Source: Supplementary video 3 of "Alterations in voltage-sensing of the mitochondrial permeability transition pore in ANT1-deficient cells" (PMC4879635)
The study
The authors use cultured human skin fibroblasts with normal, reduced or no ANT1 (a mitochondrial ADP/ATP carrier), and mouse C2C12 muscle cells with Ant1 knocked down. They stress the cells with a calcium ionophore or H2O2 under different energy conditions and follow the mitochondria.

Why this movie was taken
By the order in the text, it should be a control human fibroblast given the calcium ionophore calcimycin (2 µM) in Mg2+-free, Ca2+-containing medium without glucose, with 2-deoxyglucose (2 mM) and the uncoupler SF 6847 (1 µM). The files carry no descriptive captions, so the exact condition and cell type are unsure. The single greyscale channel is taken to be mito-DsRed2, a red fluorescent protein targeted to mitochondria. Widefield epifluorescence, 60x oil lens, 34 °C; in the methods each time point is a mean projection of 16 planes 0.8 µm apart, 0.1 µm per pixel (field about 51 µm). Recordings ran up to 4 h; the frame interval and the frame of drug addition are not stated.

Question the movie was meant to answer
Does the appearance of the mitochondria change during the treatment, and if so how, when and where in the cell?

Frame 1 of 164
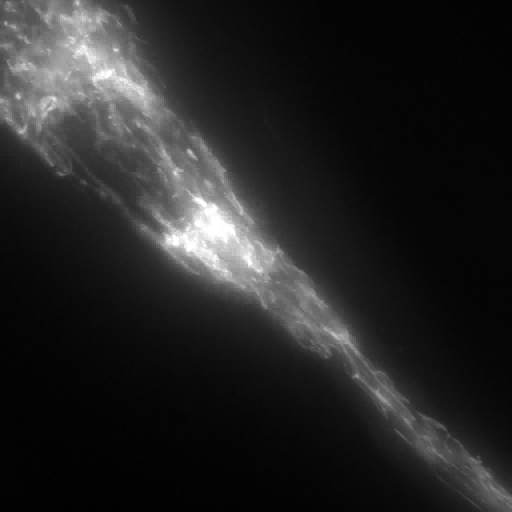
The cell is a long, spindle-shaped cell, probably a human fibroblast, whose mitochondria still form a mostly filamentous network. Mito-DsRed2 sits in the matrix, so it outlines mitochondrial shape but does not directly report membrane potential or calcium. Thread-like mitochondria run along the cell's long axis and into its narrow process, as expected if microtubules guide them. They crowd most densely at one end of a dim oval that is probably the nucleus; there the projection stacks them too thickly to resolve single organelles. A few short rods and loops lie among the threads, but widespread rounding or swelling is not evident.

Normally, respiration builds the proton gradient that drives ATP synthesis and calcium uptake, and ANT exchanges matrix ATP for cytosolic ADP. If the presumed condition is right, SF 6847 collapses that gradient while 2-deoxyglucose without glucose restricts glycolysis, leaving the cell short of ATP. Calcimycin carries calcium across membranes in exchange for protons, so it can load calcium without relying on the potential-driven uniporter. The test is whether this stress makes mitochondria fragment or swell, as permeability transition can do when solutes and water enter the matrix. This frame looks like a largely unstressed starting state, though whether drug is already present is unknown.

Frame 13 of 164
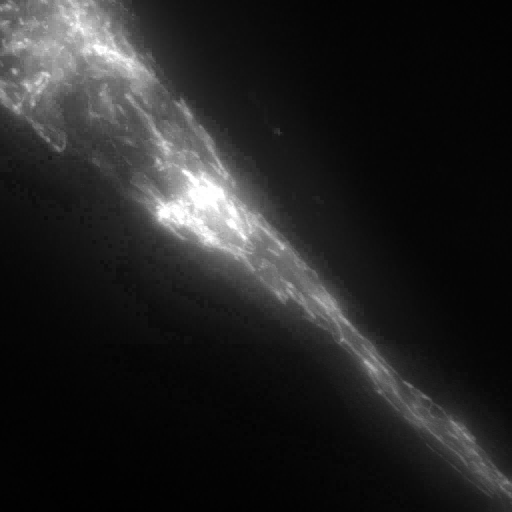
The mitochondria remain mostly filamentous, so this interval shows no widespread fragmentation or swelling. Mito-DsRed2 still outlines long threads beside the presumed nucleus and continuous strands in the process, while the dense perinuclear cluster keeps its general form. That does not show the organelles are energised: uncoupled or calcium-loaded mitochondria can keep their shape for a time.

The clearer change is in how the network is laid out. Over roughly the first half of the interval the whole cell shifts about 2 µm, and the wavy, slightly bulging strands in the near part of the process draw into a straighter, tighter bundle; then the arrangement largely holds. The process moves a little farther than the body, bringing a knot of threads in it about 1 µm closer to a loop at the cell edge. Stage drift cannot change that distance, so the cell may be starting to shorten. Calcium-activated actomyosin could do this, but ordinary retraction is equally possible. Threads flanking one side of the nucleus become indistinct, perhaps through displacement or lost focus, so this is not evidence of breakage.

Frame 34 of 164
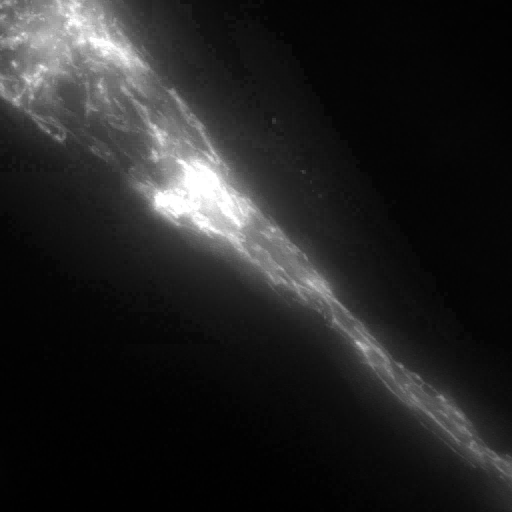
The mitochondria still resist any wholesale change of shape: mito-DsRed2 outlines long threads beside the nucleus, parallel strands through the process, and the same small loop at the edge of the cell body. If calcium and uncoupler are already present, they have not yet caused visible swelling or general fragmentation; if not, this is still baseline. The frames cannot separate these.

Threads across and beside the presumed nucleus are clearer again, which supports lost focus or displacement, rather than breakage, for their earlier fading. The cell keeps shortening slowly: the process moves about 2 µm while the body moves only about 1 µm, in step with specks outside the cell, so the loop and the process knot come a further 1 to 1.5 µm closer. Part of the shared motion is probably stage drift, but the shrinking distance between two points in the same cell is not. Actomyosin contraction could pull the process in, which would mean some ATP is still available; this is a guess.

The signal creeps up in the perinuclear cluster but also in the body and process, dropping back together near frame 30. That favours focus, illumination or display scaling over mitochondria packing into one place.

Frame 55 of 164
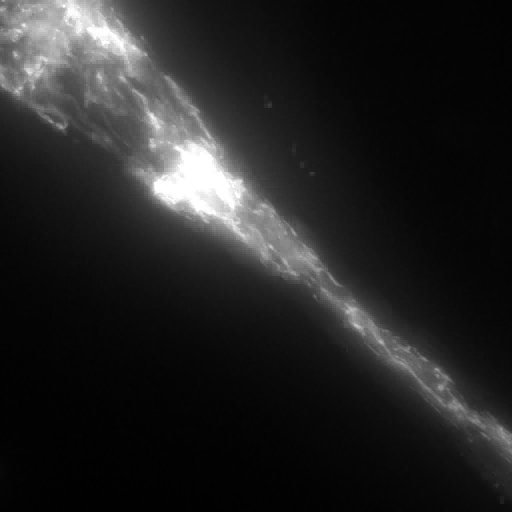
The mitochondria keep their thread-like form and their continuity. In the near part of the process, mito-DsRed2 outlines long strands through the whole interval; they look broken into short segments only at frame 55 itself, where image compression is coarse, so this is not evidence of fission or swelling. Long threads beside the nucleus and the small loop at the cell edge persist too, which argues against a cell-wide permeability transition.

The cell goes on shortening along its axis. The process moves about 3.5 µm, the body only 1 to 1.5 µm, and the loop and the process knot draw about another 2 µm together. The strands respond as slack cables would: they become wavy and gather into brighter knots in the process. Contraction by calcium-activated actomyosin, with the threads still tied to the cytoskeleton, would explain this, though ordinary retraction would also. Nearby specks move with the body, so some of the shared shift is probably drift.

The cluster fills with saturated signal, but body and process brighten as well, most strongly at the knot. Gathering of threads in a shorter cell could contribute, alongside focus or display scaling.

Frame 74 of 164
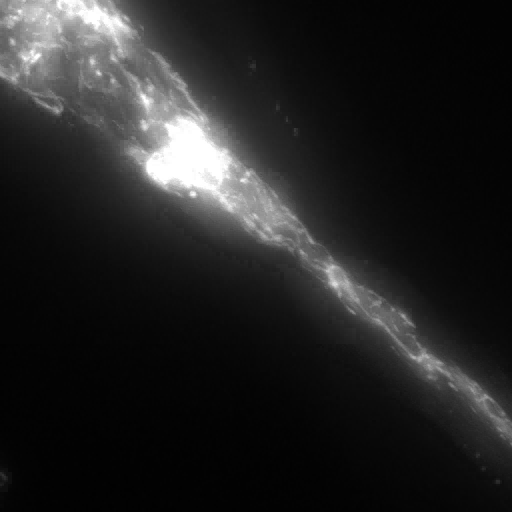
The mitochondria are still mainly filamentous, with long, wavy threads in the near part of the process and, farther along, strands that spread and rejoin around small gaps while staying aligned. They increasingly bunch into bright knots within the process.

The cell itself is shortening. The process moves 4 to 5 µm while the perinuclear cluster and the edge loop move only about 2 µm, so the loop and a process knot come another 2 to 3 µm closer; since the first frame the cell has lost about one-sixth of that length. Specks beside the process move with it, but a neighbouring cell's edge comes into view in the last few frames, drifting the opposite way, so uniform stage drift cannot explain everything. Calcium-activated actomyosin could pull the process in and buckle the threads, though ordinary retraction could too.

The signal rises sharply across the whole cell to about frame 65 and then falls back, so this swing reports focus, illumination or display scaling rather than compaction of the cluster. A compact round body appears beside the cluster from frame 73. It may be a first mitochondrion to round up, or a thread seen end-on; it does not indicate general swelling.

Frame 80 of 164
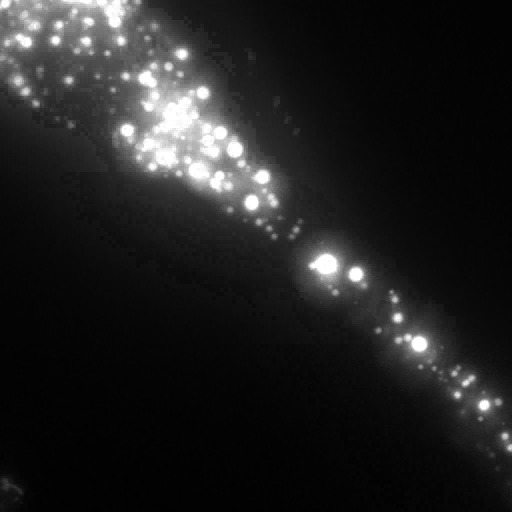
The mitochondria now undergo a cell-wide collapse from threads to spheres, the clearest sign so far of permeability transition-like swelling. The process goes first: at frames 75 and 76 its knots of bunched threads condense into compact bodies while the cell body is still mostly filamentous. At frame 77 separate, elongated blobs replace threads almost everywhere, and over the next three frames they round up. The edge loop gives way to beads, and the perinuclear cluster resolves into spheres. A neighbouring cell at the edge of the field still holds a smooth thread at frame 80, so the trigger is set within each cell.

Such synchrony probably reflects a shared calcium or energy threshold. If the pore opened, solutes and water would enter the matrix, and swelling would let the tubules round up. Calcium-driven fission or cytoskeletal loss could contribute. Mito-DsRed2 stays largely inside the spheres, so most matrices have not burst. The largest, up to about 2 µm across, form where knots lay, so several threads may have merged or packed together there.

The cell stops shortening as its mitochondria collapse, which would fit contraction running out of ATP, though ATP is not measured. Drug timing remains unknown, so the delay cannot be measured.

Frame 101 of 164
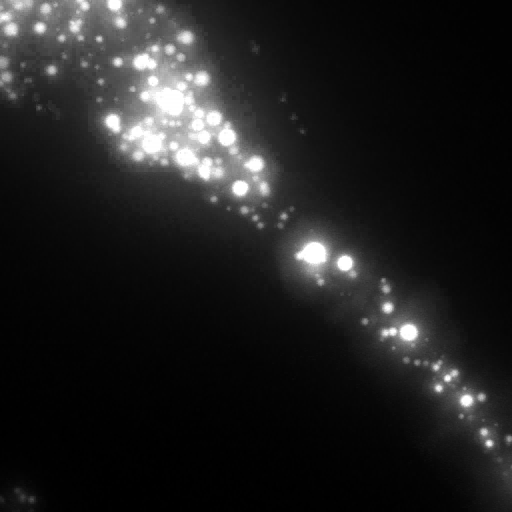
The mitochondria stay collapsed: once formed, the spheres neither stretch back into threads nor visibly burst. Rounding finishes last in the perinuclear core, where an irregular clump about 3 µm across draws into a compact, lobed mass of about 2 µm, mostly by frame 84 and fully by about frame 88. It could be one swollen organelle, a fused one or several packed closely, since saturation hides any boundaries. Elsewhere the spheres change little in size, so swelling, if that caused the collapse, has largely reached a plateau.

The neighbouring cell now follows: the smooth thread at its edge becomes a row of separate beads between frames 82 and 84, about seven frames after this cell's main collapse. Two cells in the same medium therefore reach the transition at different times, each probably at its own calcium or energy threshold.

The spheres keep almost the same neighbours, with tiny beads still beside large ones in the process, so they are probably trapped in the cytoskeleton; halted motors would fit ATP shortage, though ATP is not measured. The haze rises around frames 94 to 100 and then eases, with spheres in the process brightening too, so it does not indicate leakage. The cell shifts about 2 µm and bends slightly, without shortening.

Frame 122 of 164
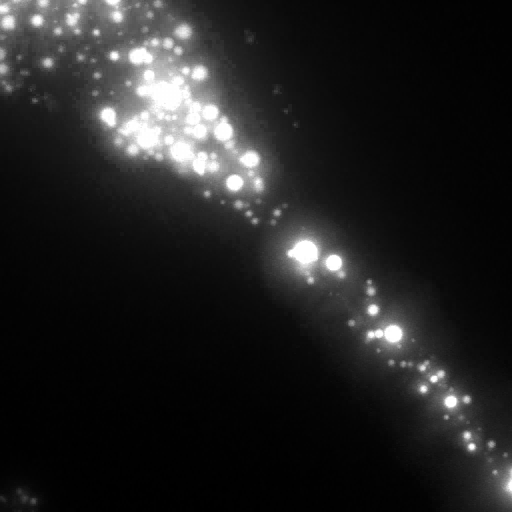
The mitochondria remain arrested as separate spheres. None visibly re-forms a thread, divides or bursts, and those in the process keep nearly the same sizes and neighbours, including the small row of beads. This supports a lasting collapse that has plateaued, with the organelles still held in place within the cytoplasm.

The signal falls until about frame 109 and then climbs, most clearly from about frame 118, so that the central mass of the perinuclear cluster merges further into saturation. The spheres and haze in the process brighten at the same time. A change shared by the whole cell is better explained by focus, illumination or display scaling than by thickening or slow leakage of mito-DsRed2 near the nucleus.

The cell itself bends slightly. Far mitochondria in the process move about 1.5 to 2 µm, while those in the body move only about 0.7 µm, much like the specks beside them, so stage drift alone is insufficient. The distance between body and process does not change measurably, so there is no sign of contraction. The large sphere appearing at its far end has probably been carried into view, not newly formed.

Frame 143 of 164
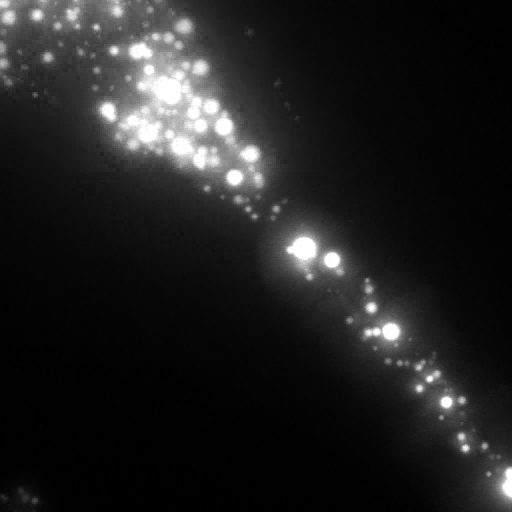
The mitochondria stay locked as spheres. None visibly divides, bursts or returns to a thread, and the bead row and large spheres in the process keep their neighbours and nearly their sizes. If permeability transition caused the collapse, it shows no sign of reversing here, and the outcome is a stable swollen or rounded state rather than progressive rupture.

The haze between the perinuclear spheres eases, mostly by about frame 133, and the spheres in the process dim in step. The swing is therefore again shared by the whole cell and gives little support for leakage of mito-DsRed2. With less haze, the central mass reads as a compact round body about 2 µm across. Whether it is one swollen mitochondrion, a fused one or several stacked together remains unresolved.

The cell body moves about 0.5 µm with nearby specks, while the far process swings sideways by about 0.7 µm without measurable shortening. That fits drift plus slight bending, not contraction.

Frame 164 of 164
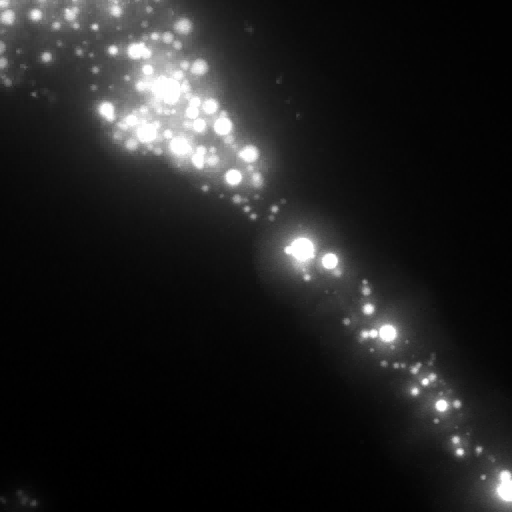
The mitochondria end the recording as they have been since the collapse: separate spheres that keep their neighbours and nearly their sizes, with none visibly dividing, bursting or re-forming a thread. Haze between the perinuclear spheres rises until about frame 150, then largely subsides as the cell makes a small excursion with nearby specks and comes back; the process brightens and dims in step. That favours focus or display scaling over mito-DsRed2 leakage. The process swings sideways by about 0.6 to 0.8 µm without shortening, so it is bending slightly rather than contracting.

Overall, the mitochondria do change: threads persist for nearly half the movie while the cell shortens, then become spheres within a few frames, process first and perinuclear core last. In isolated mitochondria, depolarisation favours permeability transition, while Mg2+, ADP and ATP oppose it [PMC7765165], so the presumed Mg2+-free, energy-starved condition would promote it. A rival exists: in osteosarcoma cells, potential below about a third of normal fragments the network through DRP1 and through OMA1 cleaving the fusion protein OPA1 [PMC5346411], which could also explain why threads do not return. Matrix swelling remains likely, but shape alone cannot prove pore opening, and this movie does not test ANT1's role.

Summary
Mitochondria in this presumed fibroblast normally form threads along the cytoskeleton, maintained by fusion, fission and osmotic balance across the inner membrane. The presumed treatment would load calcium while removing both membrane potential and glycolytic ATP. From frame 1 to about frame 74, mito-DsRed2 outlines threads throughout the cell while the cell steadily shortens: an edge loop and a knot of threads in the process come about 6 µm closer, roughly one-sixth of their distance, and the threads turn wavy and bunch into knots. Between frames 75 and 80 the network collapses into separate spheres, in the process one to two frames before the body, and shortening stops. The perinuclear core finishes last, mostly by frame 84. From then to frame 164 the spheres hold their sizes and neighbours, and none visibly bursts, divides or re-forms a thread. This pattern suits a shared threshold in each cell, probably followed by matrix swelling and loss of transport and network repair. Contraction that ends at the collapse would fit ATP running out, but ATP is not measured. The interval is not stated; if the recording lasted no more than 4 h, one frame is at most about 1.5 min, and the main collapse took under about 10 min.

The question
Yes, mitochondrial appearance changes, and the movie answers how and where clearly. Threads at frames 1 and 34 have become spheres by frame 80, first in the process, then in the cell body; only the dense core lags. Frames 122 and 164 show that the change persists. When is answered only partly: the frame numbers are clear, but the delay after calcimycin is not, because drug addition and frame interval are unknown. The cause is not answered. Permeability transition is likely, but fragmentation triggered by loss of membrane potential [PMC5346411] is a rival; mito-DsRed2 reports shape only, and no untreated or pore-inhibited cell is shown.

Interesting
1. A neighbouring cell just inside the field keeps a smooth thread until frame 82 and shows beads from frame 84, about seven frames after the main cell. Each cell probably reaches its own threshold. Moderate confidence: the same edge is followed throughout, but only a little of that cell is seen. Wide-field imaging with cytosolic calcium and ATP sensors would test this.

2. The process collapses before the body. In two of the study's other recordings, of unknown condition, the thin process also beads while much of the body is still filamentous or clumped. Thin processes have more surface for their volume, so calcium could rise sooner there, or ATP could fall sooner. High confidence in the order here, low in the cause. Calcium and ATP imaging along the process would separate these.

3. Spheres up to about 2 µm across sit beside tiny beads, and the largest in the process form where threads had bunched into knots. With constant surface area, rounding a 10 µm thread 0.4 µm wide would make a sphere about 2 µm across, with over three times the volume; merging of several threads is the alternative. Moderate confidence in the sizes, low in the cause, since saturation enlarges the biggest. Unsaturated 3D imaging through collapse, with and without cyclosporin A, would test it.

